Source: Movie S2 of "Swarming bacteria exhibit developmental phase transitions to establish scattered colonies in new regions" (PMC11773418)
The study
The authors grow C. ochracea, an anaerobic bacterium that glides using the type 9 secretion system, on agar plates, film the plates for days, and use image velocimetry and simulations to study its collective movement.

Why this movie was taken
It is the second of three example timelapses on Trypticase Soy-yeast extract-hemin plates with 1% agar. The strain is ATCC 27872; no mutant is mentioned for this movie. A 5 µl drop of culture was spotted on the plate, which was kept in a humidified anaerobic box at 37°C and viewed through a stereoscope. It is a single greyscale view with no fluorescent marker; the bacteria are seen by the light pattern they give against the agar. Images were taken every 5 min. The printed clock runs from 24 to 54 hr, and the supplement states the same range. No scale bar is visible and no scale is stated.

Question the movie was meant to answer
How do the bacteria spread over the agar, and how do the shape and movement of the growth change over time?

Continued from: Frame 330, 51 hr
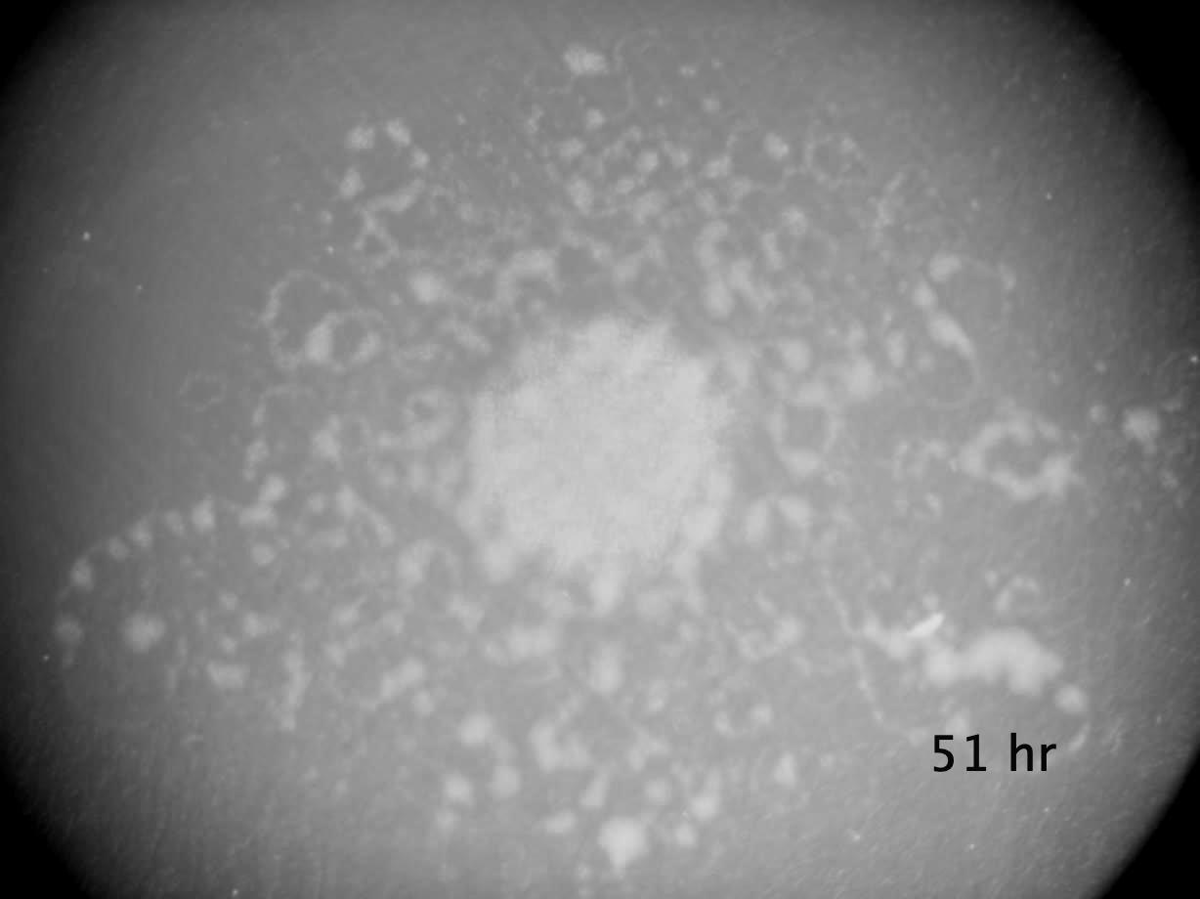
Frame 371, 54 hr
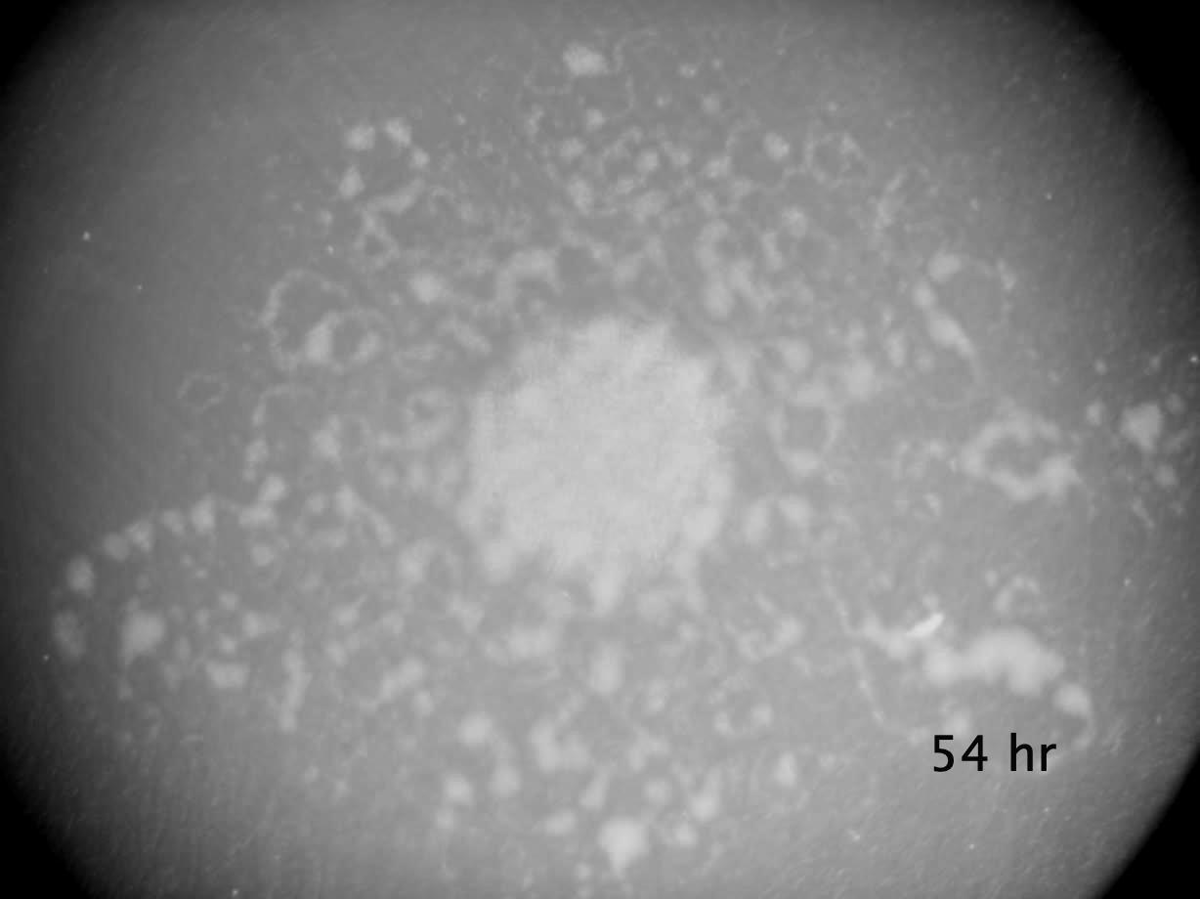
The outposts are now mostly settling and thickening in place, with only small patches still changing shape. Along the former hooked band, the piles keep their places and grow broader, until two neighbours touch. The outermost one rounds into an oval as it takes in the short tail below it, consistent with a clump absorbing its last mobile rods. The fixed spacing makes division within each pile more likely to drive the growth at this stage, with continued capture possible. The thin far side of the loop breaks into spots, and more spots appear around the clump inside it, so this last mobile stretch also seems to be condensing.

The patch near the outer edge becomes larger and lobed, its neighbouring spots strengthen, and a short strand gradually emerges beside it, probably a thin gliding group that is becoming dense enough to scatter light. The clump at the wide arc's end thickens along the arc. Visible change survives only in these outermost groups, more than three colony radii from the centre, while everything nearer is still. The central mass is about as wide as at 24 hr, so this colony has spread through a patchy, outward-moving belt of gliding groups that leaves settled clumps behind it.

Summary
*Capnocytophaga ochracea* combines surface gliding, known from related bacteria to use a cell-envelope motor and adhesins exported by the type 9 secretion system, with division. At 24 hr most cells form a dense central mass, with faint arcs nearby that are probably thin groups already outside it. By 31 hr the near arcs have thickened into patches, and thin loops and advancing strands reach about three colony radii out. From 31 to 39 hr one strand advances and hooks left, a straight strand coils left into a ring at its far end, and rings widen, probably as columns of aligned rods curl into circling bands. From 39 to 47 hr rings break into clumps, and piles beside the bright streak merge into an arch. Around 49 to 50 hr the hooked band's thin far side closes a large loop; by 54 hr the band is a chain of piles and most outposts thicken in place. Thin groups apparently explore, then settle as division and crowding raise their density. The central mass hardly widens.

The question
The movie answers much of this. The growth changes from one compact mass at 24 hr to a wide field of patches at 54 hr. Activity is confined to a patchy belt that moves outward, from about 1.5 colony radii from the centre at 24 hr to about 3 by 40 hr, roughly a tenth of a radius per hour, and then leaves part of the view. Ground behind it goes still, so the colony has a mobile fringe and a settled interior. The 31 and 39 hr frames show strands extending and bending and rings widening; the 39, 47 and 54 hr frames show thin bands turning into clumps. Density patterns on young rings creep counterclockwise as seen here, while an old ring does not. The rods' own circling and their route from the mass remain inferred, because single cells are invisible and thin layers may go undetected until dense. Without a scale, no absolute speed can be given.

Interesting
The hooked band becomes fairly evenly spaced piles by 54 hr. Crowded rods may jam and capture neighbours, setting a spacing. I am confident of the pattern, but not of the cause. Tracking sparsely labelled cells while blocking division would separate capture from local growth.

The central mass changes its radius by only about 2% over 30 hr while outposts grow far away. Its cells may be jammed, short of nutrients or less motile, although it could gain height unseen. I am confident of the fixed margin, but unsure why. Moving central and outpost cells to fresh agar, and measuring colony height, would test this.

Strands bend or coil to the left of their outward course, and brighter stretches on three young rings creep counterclockwise by about 3° per hour, slowing as clumps form. Related gliders show left-turning cells and counterclockwise vortices (PMC9127263), so a turning bias of the rods is a likely cause. I am fairly confident of the shared sense, but the drift is far too slow to be the rods' lap speed and uneven growth could contribute. High-magnification tracking of isolated cells and rings, scoring handedness and radius against cell number, would test it.

